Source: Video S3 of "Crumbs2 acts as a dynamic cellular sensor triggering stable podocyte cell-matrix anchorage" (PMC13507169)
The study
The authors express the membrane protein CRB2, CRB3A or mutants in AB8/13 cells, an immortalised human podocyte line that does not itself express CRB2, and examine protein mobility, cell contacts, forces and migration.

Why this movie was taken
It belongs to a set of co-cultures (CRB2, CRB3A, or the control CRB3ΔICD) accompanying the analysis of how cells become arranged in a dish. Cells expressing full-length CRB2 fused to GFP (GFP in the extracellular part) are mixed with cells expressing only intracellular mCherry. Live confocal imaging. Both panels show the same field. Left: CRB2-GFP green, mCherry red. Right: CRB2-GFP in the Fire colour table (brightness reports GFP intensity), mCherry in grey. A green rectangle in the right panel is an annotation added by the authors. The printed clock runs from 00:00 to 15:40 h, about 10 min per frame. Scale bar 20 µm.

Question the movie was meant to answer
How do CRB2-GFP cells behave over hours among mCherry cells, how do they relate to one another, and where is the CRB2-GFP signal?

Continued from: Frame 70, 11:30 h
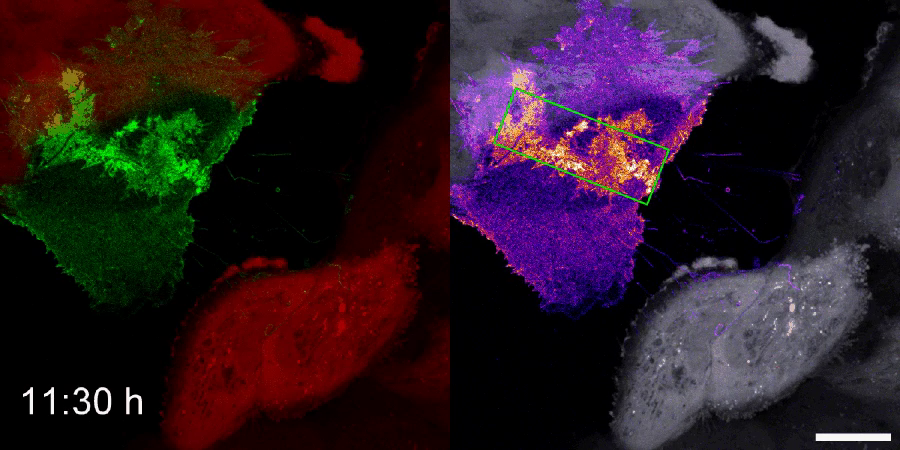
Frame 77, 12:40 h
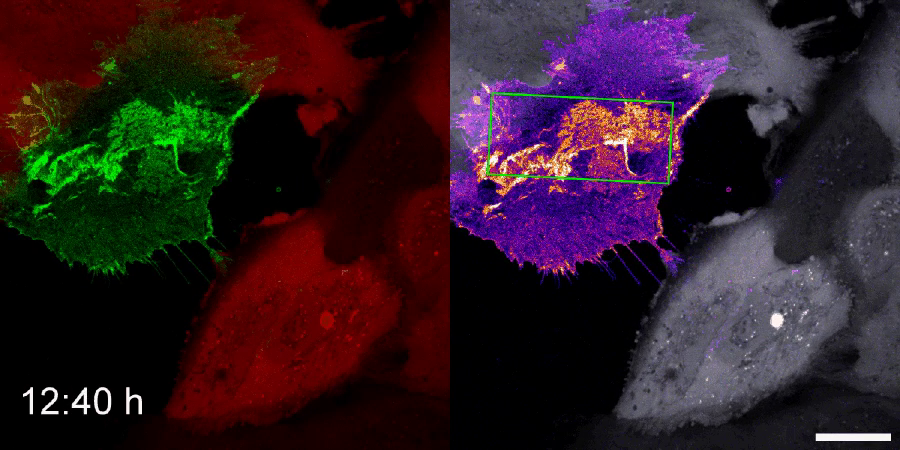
The two CRB2 daughters keep their shared contact, now about two hours old, while repeatedly rebuilding it. The patchy band becomes finger-like by 12:00, then coarser and cord-like by 12:20. By 12:30 CRB2 condenses into a thick arc, with a meshlike fan on the upper daughter's side and cleared membrane below. Ten minutes later the arc has thinned to a hooked line, and moderate CRB2 has refilled part of the cleared area. The daughters' overlapping lamellae are probably advancing and withdrawing, with the arc marking a folded or steep border and the fan a flatter overlap. Persistent enrichment despite this turnover supports trans-trapped yet mobile CRB2, though folding may exaggerate the arc.

The bright arm over the upper-left mCherry cell shrinks to thin strands by 12:30, so that site is less durable. The lower daughter spreads until 12:00, with CRB2 in a probable ruffle behind its leading rim. It then retracts, leaving fibres, some reaching the lower mCherry cell; no bright CRB2 band forms there.

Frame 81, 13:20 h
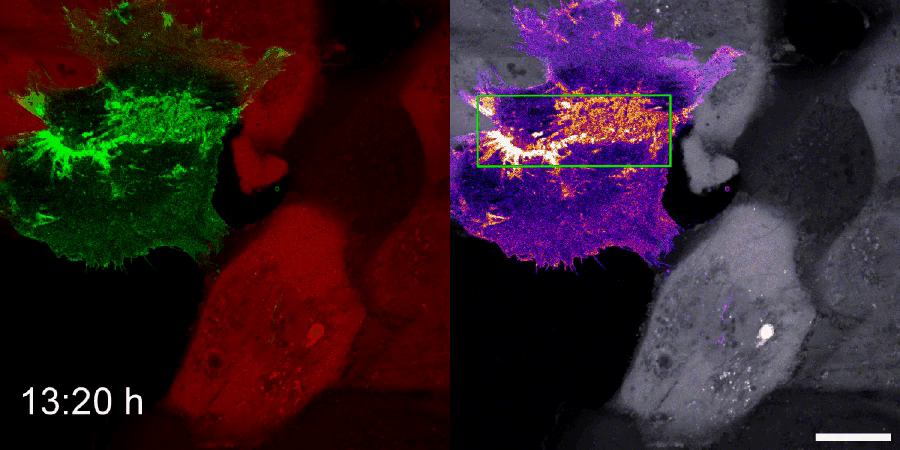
The daughters keep their CRB2-rich contact, now more than two and a half hours old, while their overlapping membranes advance and withdraw within it. At 12:50 two lobes of moderate CRB2 extend below the arc, split by a thin line. By 13:00 they have largely cleared, leaving a dense band and one bright strip that shrinks over the next 10 min. This supports the overlapping-lamella reading, with CRB2 brightest where retreating membrane probably folds. By 13:20 the contact has two textures: a broad, even mesh near the free edge, probably a flatter overlap, and a thick cord with radiating fingers at the other end, probably steeper or interdigitated membrane.

The overlap on the upper-left mCherry cell spreads, then collapses by 13:10 to a bright tuft, so CRB2 can brighten without a CRB2 partner; duration and extent separate the daughters' contact better than brightness. A mCherry lobe advances into the free gap beside them, while the lower daughter's corner touches the lower mCherry cell without forming a bright band.

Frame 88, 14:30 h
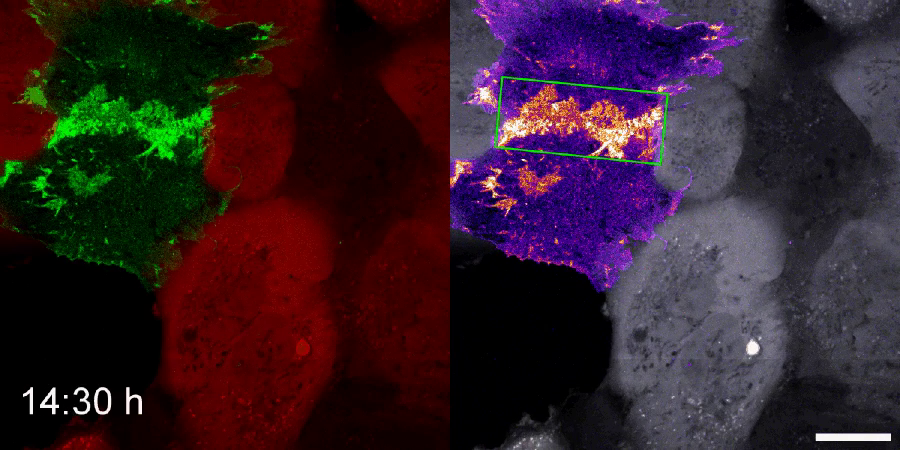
The daughters keep their CRB2-rich contact, now nearly four hours old, while mCherry neighbours rearrange around them. The thick cord thins by 13:40, and by 14:00 the two textures have merged into one winding, scalloped band that then pushes lobes into both daughters. These are probably interleaved lamellae holding CRB2 trapped in trans. At 14:20 a CRB2-rich lobe reaches into the lower daughter; ten minutes later the link has cleared, leaving an isolated patch almost in place. It could be overlap that stayed bound as surrounding membrane withdrew, though a dorsal fold or internalised membrane is possible.

By 13:40 the mCherry layer that the upper daughter had overlapped has parted, leaving that daughter lying between mCherry cells with only fringes over or under them. Overlap drops from about a fifth to a tenth of the pair's visible area in 20 min. The CRB2 pair therefore stays joined as its mixed overlaps come apart.

By 13:50 the mCherry lobe has closed the free gap: its border with the daughters gains no continuous bright CRB2 band, supporting a need for CRB2 on both sides. The lower daughter's lobe over it stays dim and shrinks to a fringe and fibre. Crowding may explain why the shared contact shortens, from about 50 to 40–45 µm, while the lower daughter extends a corner along the lower mCherry cell.

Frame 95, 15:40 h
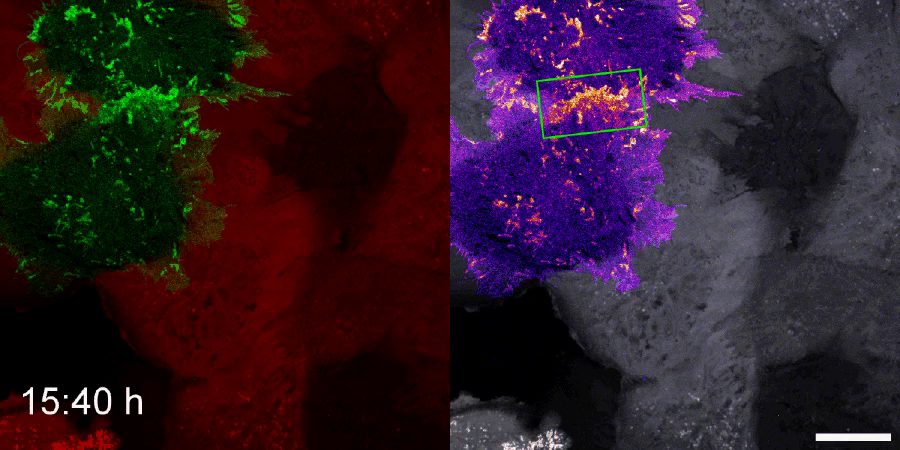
The daughters still hold together at the end, five hours after first meeting, but their CRB2-rich contact is shrinking. By 14:40 its lobes fuse into one broad mesh, probably extensive membrane overlap. From 15:00 its ends draw inward, and by 15:40 a narrower, dimmer band spans roughly 25 µm, down from about 40 µm. Cell-body signal does not fall in parallel, so bleaching alone explains this poorly; less overlap, and less trapped CRB2, fits better.

mCherry cytoplasm fills the notches beside the contact as the daughters' facing sides round. Neighbours may be wedging in, or cortical tension may be narrowing the contact. Meanwhile both daughters spread ruffled lobes over or under mCherry cells, where CRB2 stays mostly dim.

The isolated patch shifts by 14:40 and disperses by 14:50, so my bound-overlap reading now looks less likely than a mobile fold or internalised membrane. Overall, lasting CRB2 enrichment marks the CRB2-to-CRB2 contact, but this is one probable sister pair.

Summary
CRB2 is a mobile membrane protein on podocytes that continually spread, retract and overlap their neighbours. From 00:00 to about 08:40, a CRB2 cell cycled lamellae over or under mCherry cells, with overlap growing from about 10% to nearly 30% of its area. CRB2 covered its surface and gathered in short-lived rods and clusters, probably largely membrane folds, but formed no lasting line at mixed borders. An upper mCherry neighbour divided at about 02:20, and its daughters respread side by side. A second CRB2 cell came near (04:30–05:10) but never touched.

From 08:50 the CRB2 cell contracted. Its right flank collapsed by 09:30 and its lower end by 10:00, leaving CRB2-bearing fibres. Two bodies appeared at 10:20, so this was probably mitosis, although no DNA label confirms it. The presumed daughters met by 10:40, and CRB2 concentrated where they touched, forming a nearly continuous band by 11:20–11:30. The band kept remodelling but persisted to 15:40, shrinking from about 40–45 to 26–28 µm after 14:50. Trans binding that traps CRB2 in overlapping membranes fits best; folding and membrane stacking may add signal.

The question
The movie answers this partly. CRB2 cells stay motile among mCherry cells, extending broad but changeable overlaps without lasting CRB2 enrichment (00:00, 04:30, 08:40). Where two CRB2 cells touch, CRB2 becomes strongly and lastingly enriched (10:40–15:40; 11:30 is clearest), at about three times the cell-body signal. Being sisters is not the whole explanation: in a companion movie, CRB2-GFP and CRB2-HaloTag cells also form a band where they meet, lasting more than seven hours. In another CRB2 and mCherry co-culture, a CRB2–CRB2 contact breaks and re-forms its band.

The pair's five hours together is weaker evidence for adhesion, since the mCherry sisters here also stayed adjacent for over six hours (03:20–09:50). In the companion movie that is probably the CRB3ΔICD control, sisters show a brief bright bridge, then move apart to a thin strand within about 1.5 h; one pair proves little. The probable CRB3A movie also has bright sister borders, so brightness alone does not prove trans binding. Human CRB2 does bind itself, but whether in cis or trans is unsettled (PMC10992996). This movie cannot show that CRB2 cells seek each other or sort from mCherry cells.

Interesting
1. The CRB2-rich contact rebuilds within tens of minutes yet lasts hours (12:20–14:00), even as the mCherry cells overlapped by the upper daughter part around it (13:20–13:40). CRB2 may be trapped yet exchangeable between interleaved lamellae. The turnover is clear; the mechanism is moderately likely. FRAP at the contact versus free membrane, a membrane dye and electron microscopy would separate trapping from folding.

2. CRB2 rods rise from about 1% to 7% of the cell between 07:40 and 08:10, before the presumed division. This could reflect early cortical changes before mitosis, or chance, since rods covered 4–7% at times in the first 90 min too and clusters return by 15:40. I have low confidence in the link. A DNA or cell-cycle reporter, a membrane marker and an endocytic tracer across many divisions would test it.

3. CRB2-bearing fibres and remnants stay on neighbours and substrate after the body recoils (10:10, 11:30). In other cells, retraction fibres guide daughters back into the mother's footprint (PMC7614879). Here the remnants are certain but guidance is doubtful: the fibres fade, and an mCherry cell, not the daughters, fills much of the vacated right side. Laser-cutting fibres while tracking respreading, with adhesion markers, would test this.

